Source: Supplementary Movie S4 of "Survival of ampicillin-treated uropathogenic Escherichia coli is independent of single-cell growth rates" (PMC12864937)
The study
The authors grow a clinical isolate of uropathogenic Escherichia coli (strain CFT073) in microfluidic devices, film single cells before, during and after ampicillin, and ask how growth before the drug relates to the fate of each cell.

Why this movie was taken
It is one of a set following individual cells through a 4-hour drug exposure in rich medium. The bacteria express YFP from a plasmid. YFP fluorescence is green and phase contrast is red, merged in one panel; the authors score lysis by abrupt loss of cellular fluorescence. The large circle is the wall of an SU-8 microchamber patterned on the coverslip; the small inner circle is an SU-8 pillar supporting the overlying membrane. LB medium flows constantly; 50 µg/ml ampicillin is in the flow from 120 to 360 min (labelled "AMP"). The white arrow marks a cell the authors chose to follow. Images every 4 min; the printed clock runs from 0 to 436 min (the file has 104 frames, so some time points may be missing). Scale bar 10 µm.

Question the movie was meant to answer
How does the arrowed cell behave before the drug, and what happens to it and to the other cells once ampicillin is added?

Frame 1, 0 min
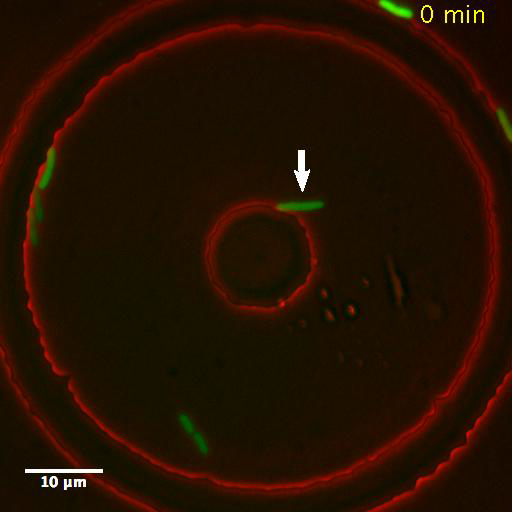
The system is a handful of uropathogenic *E. coli* founder cells held in a shallow chamber, where flowing LB keeps nutrients high so that each lineage's growth depends on its own physiology. A rod of this species elongates by inserting new peptidoglycan along its side wall, then builds a septum at midcell and splits. Ampicillin acylates the penicillin-binding proteins that cross-link this wall, while the cell's own hydrolases keep cutting it. Turgor can then burst the envelope, so killing usually depends on active wall synthesis, and slow-growing or dormant cells often survive longer. The experiment asks whether growth before the drug predicts each cell's fate. Plasmid-borne YFP fills the cytoplasm, so its abrupt loss will report lysis.

No drug is present yet, and all the fluorescent cells look intact. The cell near the lower wall is in late division or has just divided: a dim gap separates two halves of about 3 µm each. The arrowed cell beside the pillar is about 6 µm long with no clear constriction, so it is probably late in its cycle, though one frame cannot show whether it is growing. Other cells lie along the chamber wall. YFP differs between cells, probably through plasmid copy number, expression or focus, so brightness alone says little about viability.

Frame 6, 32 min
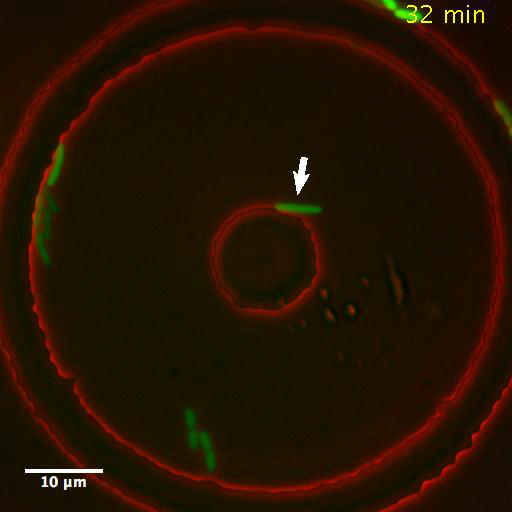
The population already splits into growing and non-growing cells in the same flowing LB, well before ampicillin. The pair near the lower wall has separated, and its daughters have slid alongside each other. Each has elongated from about 3 to just over 5 µm and shows a new midcell gap, so septation is under way again and their length doubles in roughly 35 to 40 min. The dim cells on the side wall have also multiplied, into a cluster of about four.

The arrowed cell stays at about 6 µm without a constriction, so my earlier "late in its cycle" reading now looks doubtful: it is probably growth-arrested or extremely slow. The brighter cell on the side wall is similarly static. Because neighbours are growing, general nutrient failure is unlikely; an internal state such as dormancy, prolonged lag or damage could explain the arrest. Intact YFP argues against lysis but does not prove viability. Low wall synthesis would leave ampicillin little to disrupt.

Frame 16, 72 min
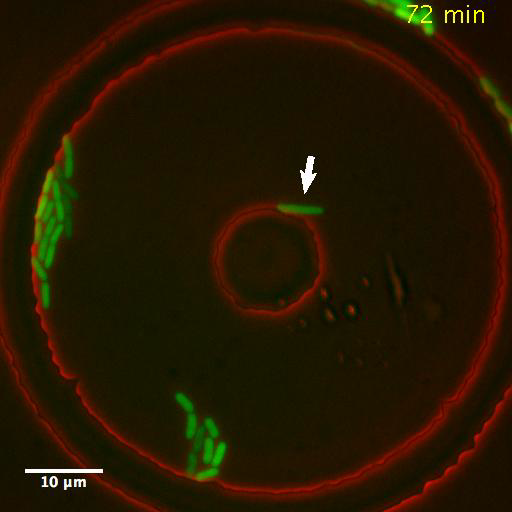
The growing lineages complete another full cell cycle while the arrowed cell still does nothing measurable, so the growth difference within the population is now persistent. The septating pair near the lower wall has become eight short rods of about 2.5 to 3 µm, one doubling in 40 min, which fits the earlier estimate. The side-wall lineage has become a packed microcolony of roughly a dozen cells, whose elongation pushes neighbours along the wall.

Most dividing cells have also become brighter. If focus is not responsible, YFP is being made faster than growth dilutes it, perhaps as expression or plasmid copy number recovers; a few dim siblings show that this varies between cells.

The arrowed cell remains about 6 µm long, without a septum or a comparable rise in YFP. That strengthens growth arrest over a brief lag, but does not separate dormancy from damage. The brighter side-wall cell also stays near 5.5 µm, and its tilt probably reflects pushing by its growing neighbours.

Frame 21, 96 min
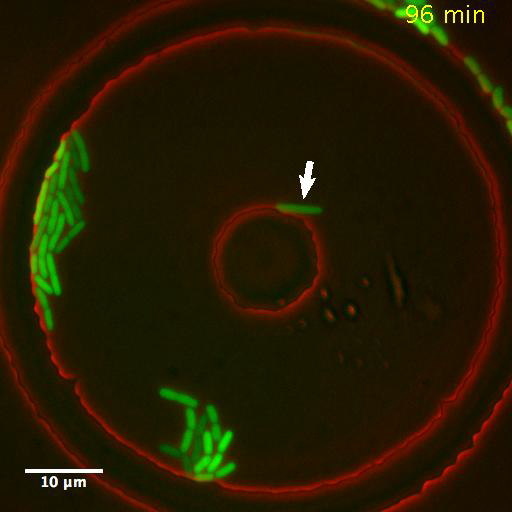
The growing cells are building new side wall quickly and are moving into another round of division. The outermost rod of the lower colony stretches from about 3 to 5 µm in 24 min, a doubling time of roughly 30 to 35 min, slightly faster than estimated earlier. Several of its siblings now show midcell gaps, so the eight rods are well on the way to sixteen. Elongation is also pushing a dim sibling out along the wall. The side-wall microcolony thickens, and its lowest cell also nearly doubles in length.

The arrowed cell stays at about 5.8 µm with no septum. Its YFP does not rise while that of the dividing cells does, so a general imaging change is unlikely; its net reporter synthesis is probably low too. The longer side-wall cell also stays near 5.5 µm, tilting gradually as dividing neighbours push it.

With ampicillin 24 min away, the drug will meet two kinds of cell: many inserting and septating wall, and at least two with little detectable growth.

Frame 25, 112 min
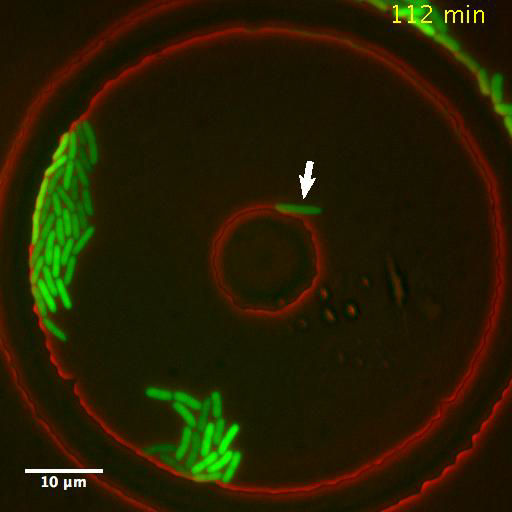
The growing cells complete the division round they had begun, so they will meet ampicillin in rapid, active growth. The outermost rod of the lower colony finishes its septum within about 8 min. Its two daughters then keep elongating and hinge apart at their new poles, and their combined length rises from about 5 to 7 µm over 16 min, again a doubling time near 33 min. The lowest side-wall cell also divides, and its outer daughter swings away from the wall between 108 and 112 min, probably as pressure from growing neighbours bends the weak pole-to-pole contact. The dim sibling in the lower colony lengthens too, so low YFP does not mean low growth.

The arrowed cell stays at about 5.8 µm with no septum, now for nearly two hours, or over three doublings of its neighbours. The long, dim cell at the upper edge of the side-wall colony, probably the static one noted before, is carried outward with little elongation. No cell visibly loses its YFP abruptly, so lysis is not evident before the drug.

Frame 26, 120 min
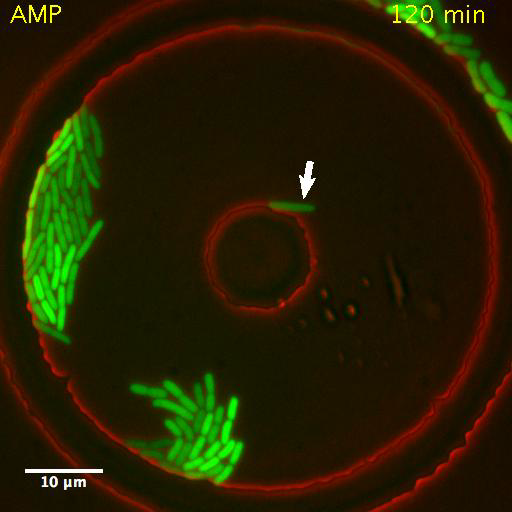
The growing cells meet ampicillin at full pace, elongating and dividing, so the penicillin-binding proteins the drug targets are in heavy use. In the lower colony, the two outer daughters lengthen from about 3.3 to 4.6 µm and from 4 to 5.8 µm, and midcell gaps show new septa forming. The lowest bright side-wall rod grows similarly and now septates. It presses on a dimmer rod, very probably the outer daughter that swung off the wall by 112 min: it has lengthened from about 2.8 µm at 100 min to 4.2 and now 5.2 µm, so this is a grower despite its lower YFP.

The side colony's fluorescent area rises by about a third in 8 clock minutes, where the preceding growth rate predicts about a fifth. Imaging probably paused around the medium switch, so I would not read this as a burst of growth or a drug effect.

The arrowed cell stays at about 5.8 µm beside the pillar, without a septum. The long, dim cell at the colony's upper edge, static since the start, also barely changes at 5.6 to 6 µm. No cell bulges or abruptly loses YFP: the drug is only just entering, and wall damage must accumulate before lysis. This frame is therefore essentially the pre-drug baseline.

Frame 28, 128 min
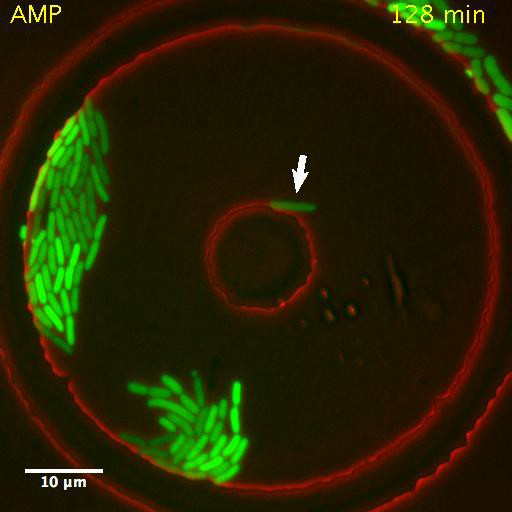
Ampicillin starts killing growing cells within 4 to 8 min of entering the flow, and it does so one cell at a time. The first to go is a rod just inside the row pressed on the side wall: its YFP halves by 124 min and is nearly gone by 128, as part of that wall row goes dark too. In the lower colony, a visibly septating pair at the inner edge is still bright at 124 min but has lost its YFP by 128, leaving a faint dark remnant: rapid lysis with cytoplasm escaping. Septation demands intense wall synthesis, so division sites are probably early weak points; other *E. coli* work finds them prone to lysis when septal wall reinforcement fails [PMC13423804]. The dim neighbour now carries a small knob at its tip, either a membrane bulge through failing wall or debris from the lysed pair. A small bright body appears just beyond the side wall, possibly extruded cytoplasm.

Most other growing cells remain intact and some still lengthen: one rod at the side colony's inner edge reaches about 7 µm with a midcell gap, and the dim rod at the colony's lower end goes from about 5.2 to 6.6 µm. The arrowed cell stays at 5.8 µm with YFP retained, consistent with low wall synthesis sparing it so far.

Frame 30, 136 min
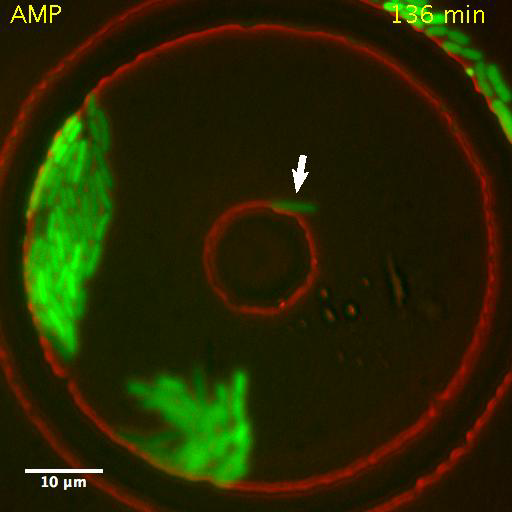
Most growing cells survive their first 16 min of ampicillin: both colonies keep their YFP, so the lysis at 128 min took only a few cells and has not yet become a wave. The damage is probably still building, with cross-linking blocked while hydrolases and turgor keep stretching the wall. The inner-edge pair of the lower colony now reaches roughly 1 µm further inward and the side colony bulges slightly, which suggests continued elongation, but focus loss broadens every outline and hides septa, bulges and single lysed cells.

The lysed pair stays dark, whereas its dim neighbour keeps its YFP; its knob can no longer be resolved. The small bright body outside the wall disappeared within 4 min, so my "extruded cytoplasm" reading is weak: a cell or debris passing in the flow is equally possible.

The arrowed cell stays near 6 µm without visible lysis, and its slight dimming is probably defocus rather than leakage.

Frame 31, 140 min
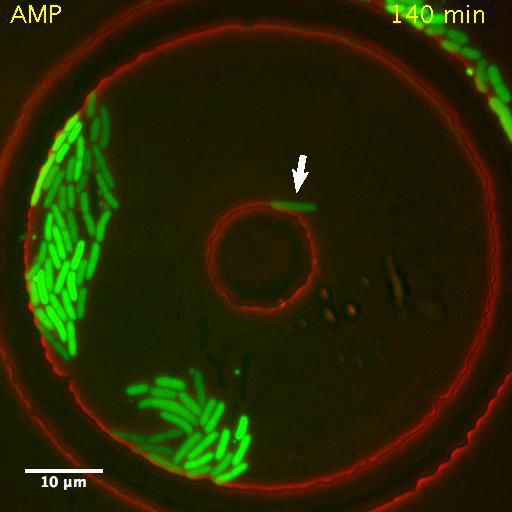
Ampicillin is still killing growing cells one at a time, now 20 min into exposure. At the inner edge of the lower colony, one cell of a bright septating pair, intact at 136 min, has lost its YFP and become a dark rod-shaped remnant, while a bright rod, probably its sister, remains directly behind it. Its envelope probably ruptured within one 4-min interval, spilling most of the cytoplasm, and if the two were sisters the septum had already sealed between them. A small fluorescent speck nearby may be residual cytoplasm in a membrane vesicle. The other dark remnant nearby is the pair that lysed at 128 min. Another rod, along the inner edge of the side colony, has also gone dark among a few specks. The dim neighbour again shows its tip knob, so a persistent bulge or attached vesicle is more likely than passing debris.

Most rods in both colonies keep sharp outlines and uniform YFP. One curved cell in the lower colony has lengthened from about 6 µm at 120 min to nearly 8 µm without an obvious septum, apparently elongating while division is blocked.

The arrowed cell remains 5.8 µm, its YFP clear again, supporting defocus rather than leakage at 136 min.

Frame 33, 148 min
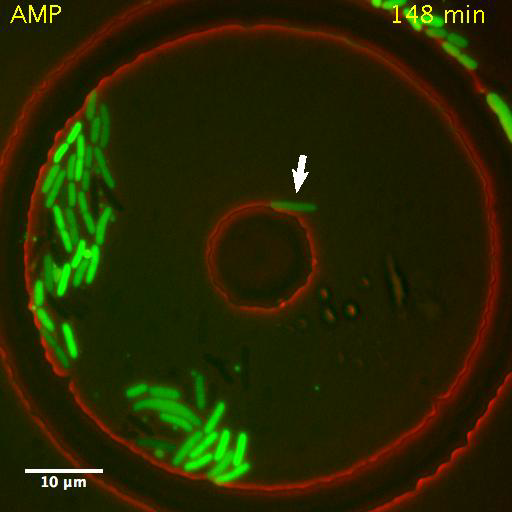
Ampicillin killing now accelerates from scattered single lyses to a wave, 24 to 28 min into exposure. By 144 min the lower colony has lost several rods, including a dim one that leaves a dark remnant. The side colony then loses almost half its fluorescent cells by 148 min, mostly in its bright lower half and along the wall. This near-synchrony suggests many cells reach a similar damage threshold together; neighbours are also close kin with similar growth histories. Small round fluorescent bodies between rods could be bulging membrane or released vesicles.

The survivors are not simply growth-arrested: the curved lower-colony cell lengthens from nearly 8 to over 9 µm without a visible septum. Its side-wall elongation apparently continues while division lags, so it may only be dying later. Dim cells both lyse and survive, so YFP level does not predict fate.

The arrowed cell remains 5.8 µm long and fluorescent, still consistent with low wall synthesis.

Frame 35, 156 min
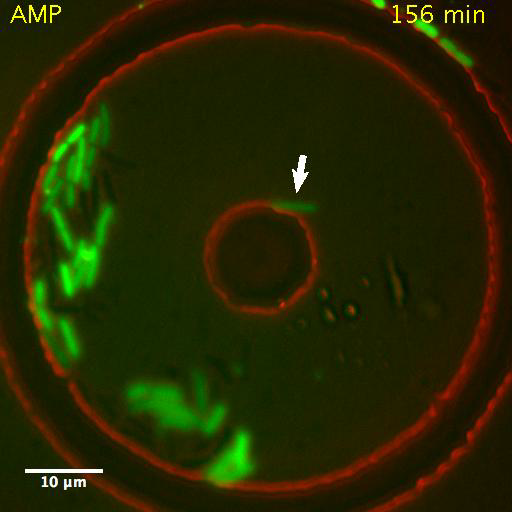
Ampicillin lysis keeps spreading through the growing lineages, now 28 to 36 min into exposure, and each cell still dies abruptly while its immediate neighbours last longer. In the side colony, several mostly dim rods along the inner edge and middle lose their YFP by 152 min, leaving dark remnants, and the topmost cell follows by 156. In the lower colony, the group of bright rods against the wall survives to 152 min and then loses several members within 4 min. Cells outside the chamber wall also disappear, either lysed or carried off by flow. Probably small differences in wall damage or cell-cycle stage set the timing.

Defocus blurs the survivors, so continued elongation or bulging cannot be judged.

The arrowed cell keeps its YFP and its length of about 5.7 µm. The outermost cell at the side colony's upper inner edge also persists. It can be followed back as the static cell on the side wall at the start, so both non-growers survive, while the other long, dim cell near it has lysed.

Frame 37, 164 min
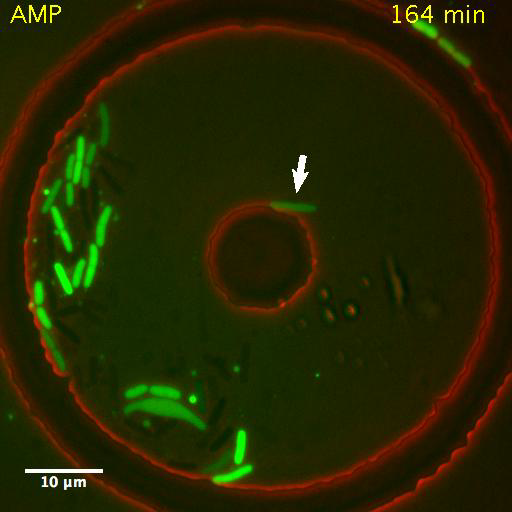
Ampicillin keeps lysing the growing lineages cell by cell at 36 to 44 min of exposure. By 160 min the bright rod beside the dim wall cell at the bottom of the side colony has emptied to a dark remnant, as has one rod of the lower colony. By 164 min the bright pair at the upper wall and a dim rod beside it have also lost YFP. One wall-side rod in the lower colony fades to a faint ghost within 4 min, probably caught with some cytoplasm still draining.

The curved lower-colony cell now spans about 11 µm and is swollen to nearly 2 µm across its middle, roughly twice its neighbours' width. It has probably kept adding poorly cross-linked wall while division was blocked. Other survivors barely lengthen between 160 and 164 min, so growth may be stalling. The dim wall cell at the bottom of the side colony, a grower before the drug, has stayed near 6.5 µm since 128 min with an unfinished-looking gap at midcell, so it has stopped growing. Round fluorescent bodies beside lysed rods are probably vesicles retaining cytoplasm.

The arrowed cell stays near 5.8 µm with YFP intact. The static cell at the upper inner edge also persists at about 5.7 µm.

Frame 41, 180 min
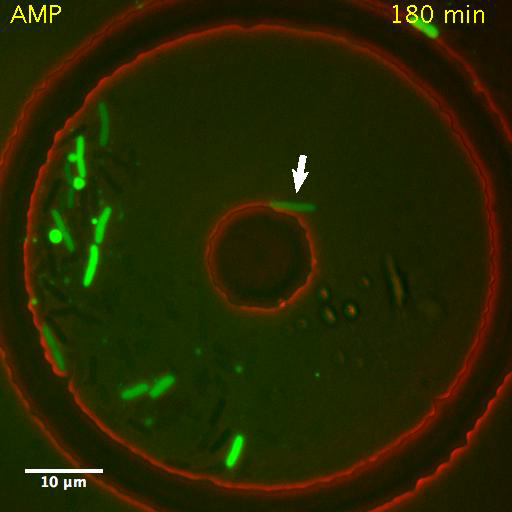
Ampicillin now brings the damaged walls of surviving growers to failure, 44 to 60 min into exposure, and for the first time bulging can be seen before the cell empties. In the side colony, round fluorescent bodies up to about 1.6 µm wide appear against several rods between 176 and 180 min, and one adjoining rod dims as its sphere shines. Turgor is probably pushing membrane and cytoplasm out through a breach in the wall, so some round bodies I called vesicles may have begun as attached bulges.

The swollen, curved cell reaches about 12 µm, holds its YFP until 176 min and is gone by 180; its neighbouring rod swings as that contact is lost. Fluorescent cells in both colonies fall by roughly half. The other bright rods barely lengthen, so growth has largely stalled without assuring survival.

The arrowed cell stays near 5.8 µm with YFP intact and no bulge. The static cell at the upper inner edge and the arrested grower at the lower side wall also persist unchanged.

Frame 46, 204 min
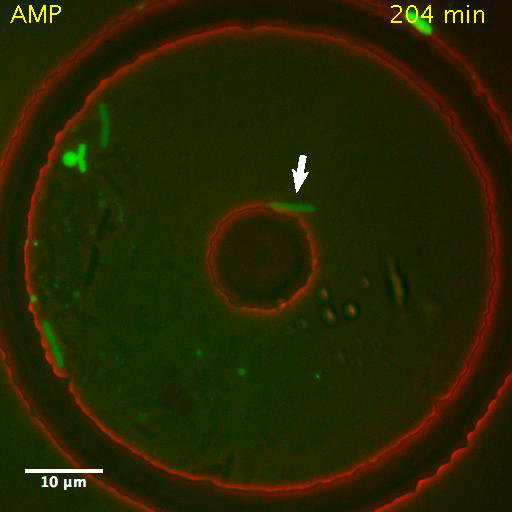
Ampicillin now nearly finishes off the growing lineages, 60 to 84 min into exposure. Most remaining bright rods in the two colonies lyse by 184 min, another by 188, and the last intact bright ones by 196; no further lysis follows to 204. The dark remnants keep their rod outline, so the wall probably broke locally and let cytoplasm escape rather than dissolving.

One damaged grower persists at the upper side wall. Its midcell bulge swells from about 1.2 to 2 µm while the rod shortens from about 5 to 3.5 µm and kinks there. Cytoplasm is probably moving into a membrane bulge through a breach near the division site; retained YFP shows the membrane still holds, not that the cell can recover.

Four intact rods remain in view. The arrowed cell and the upper inner-edge cell, both static before the drug, stay near 5.8 µm without bulging, which fits low wall synthesis as protection. The dim lower wall cell, about 6.5 µm, grew and divided before the drug and then stopped. A bright rod just outside the chamber wall belongs to a group that was multiplying before the drug. So pre-drug arrest is not the only route to outlasting the wave, and none of these cells' viability has been tested.

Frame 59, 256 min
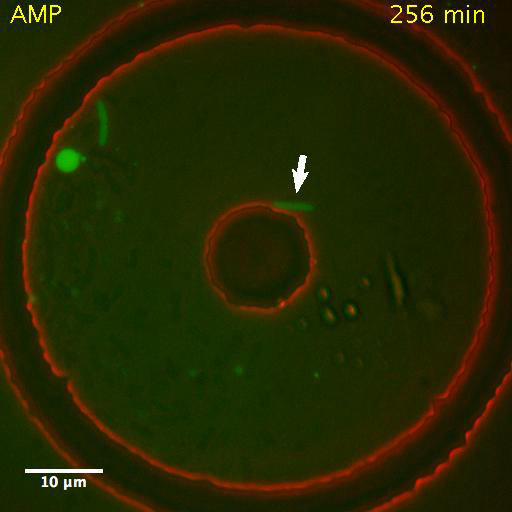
Ampicillin has now driven the damaged grower fully out of its rod shape, 84 to 136 min into exposure, and two more rods from growing lineages are lost. The bulge swallows the kinked rod: by 232 min only stubs project from it, and by 248 it is a nearly smooth body about 3 µm across. By 252 the last stub has become a small separate-looking fluorescent body at its edge. Without a load-bearing wall to hold the rod, the cytoplasm has probably moved into a spheroplast-like cell enclosed by membrane. Its apparent volume exceeds that of the earlier bulge plus rod, suggesting water uptake and perhaps continued membrane synthesis, although a shallow chamber may flatten it. Retained YFP shows that the membrane still holds.

The lower wall cell, the grower that stopped early in the drug, keeps its rod shape and midcell gap through 244 min, then vanishes by 248 with no bulge or clear remnant, through lysis or detachment. The bright rod outside the chamber wall follows between 252 and 256. Both outlived most of their kin by about an hour.

The arrowed cell and the static upper cell remain fluorescent rods with no sign of elongation. Their YFP has fallen together to about half its starting level since 0 min, smoothly, so bleaching without new synthesis is more likely than leakage.

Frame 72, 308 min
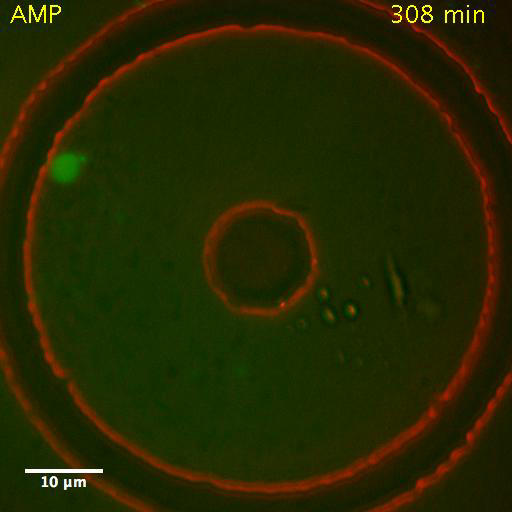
Ampicillin is still flowing when the arrowed cell finally dies, so its long growth arrest delayed lysis but did not prevent it. At 256 min it is still a fluorescent rod of normal width; by 260, about 140 min into exposure, its YFP is gone and a faint dark rod remains beside the pillar, which favours lysis over detachment. The static upper cell loses its YFP in the same 4 min and also leaves a faint dark rod in place, so both non-growers probably lysed. The spheroplast-like cell stays bright, so this is not a general loss of signal.

My protection reading therefore needs weakening: low wall synthesis probably slowed the damage, while residual wall turnover let it accumulate without measurable elongation. Gradual failure of cells already injured before the drug is also possible.

The sphere is now the only cell-sized fluorescent body. It widens from about 3 to 3.8 µm by 300 min, and its YFP grows dimmer by about a third while the total hardly changes. That pattern indicates dilution: water enters, little or no net YFP is made, and the membrane does not leak measurably. The added surface needs membrane from somewhere, either folded or newly made. Recovery is untested.

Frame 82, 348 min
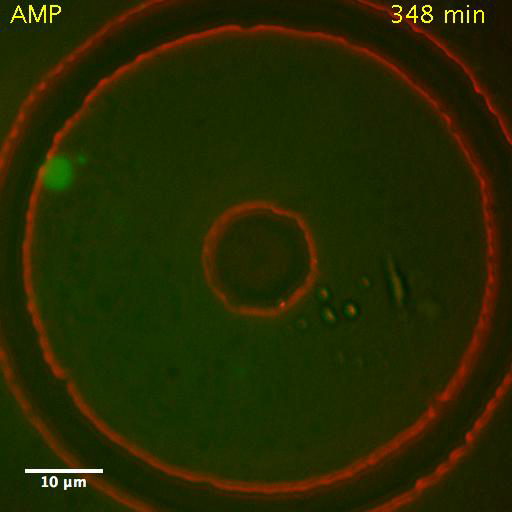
Under continuing ampicillin, the spheroplast-like cell still holds its membrane and slowly enlarges, now nearly 4 h into exposure. Its sharpest view, at 340 min, shows a smooth, slightly oval body averaging about 4.3 µm across, against roughly 3.8 µm at 300 min. If it is roughly spherical, its volume has grown by nearly half; flattening in the shallow chamber would alter that estimate. Its total YFP changes by only about a tenth, so it is still swelling mainly with water, with the membrane stretched, unfolded or extended to match. It shows no rod regrowth or division, as expected while wall cross-linking is blocked.

The small fluorescent body, a remnant of the old rod's last stub, stays put while the sphere drifts toward the chamber wall, mostly after 340 min, and a clear gap opens between them. They are therefore separate now, or joined only by something too thin to see.

No other intact fluorescent cell appears; faint specks at the old colony sites are probably vesicles or debris. Evenly retained YFP shows an intact membrane, but recovery can only be tested after the drug leaves at 360 min.

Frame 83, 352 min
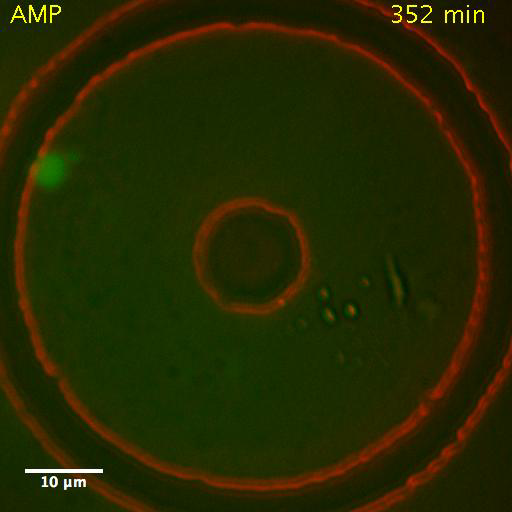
The spheroplast-like cell gets through another 4 min of ampicillin unchanged, 232 min into exposure and 8 min before the drug is due to leave the flow. It stays about 4 µm across and evenly filled with YFP, so its membrane still holds the cytoplasm. Its slightly softer edge is probably defocus rather than leakage or swelling. It also keeps its place: the cell, the small fluorescent body beside it and the chamber wall all shift together, which is stage drift, so the earlier movement toward the wall has paused.

No bud, rod or division appears, as expected if blocked cross-linking still prevents it from rebuilding a wall. No other intact fluorescent cell is visible. The sharp spots and streak between the pillar and the wall do not move with the chamber, so they are probably dirt in the optics and should not be counted as cell remnants.

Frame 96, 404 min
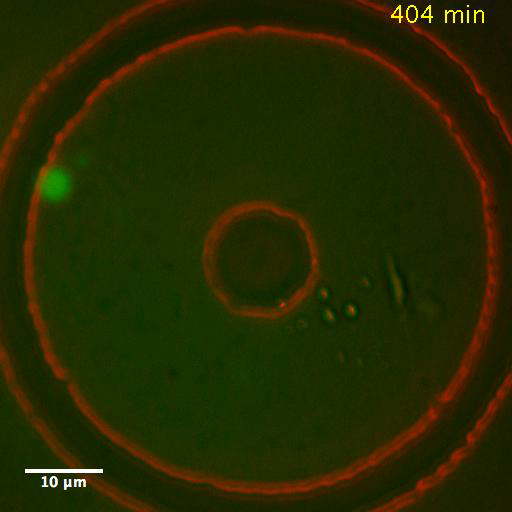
Ampicillin leaves the flow after 360 min, but the spheroplast-like cell shows no rod regrowth in its first 40 min or so of drug-free LB. It keeps its YFP, so its membrane has survived the whole exposure and the medium switch. Its slow enlargement reverses: it averages about 4.4 µm across in the sharp views at 360 to 368 min and about 3.9 µm from 388 to 404, while its YFP becomes brighter per unit area and the total changes little. A loss of water, roughly a quarter to a third of the volume if it is spherical, fits this best. A change in flattening against the chamber is also possible, and the cause is unknown.

No rod, bud or constriction forms. Ampicillin binds penicillin-binding proteins covalently, so cross-linking probably resumes only as new enzyme is made. Recovery can also be slow: in other *E. coli* work, L-form-like cells regained rod shape through several fissions and one ampicillin survivor resumed dividing about 6 h after drug removal [PMC12074638]. A cell too damaged to recover would look the same.

The cell slides about 1.5 µm along the chamber wall, away from the small fluorescent body, confirming that they are separate. Faint specks at the old colony sites do not grow, and no rod resumes division, although pre-drug growers doubled in about 33 min.

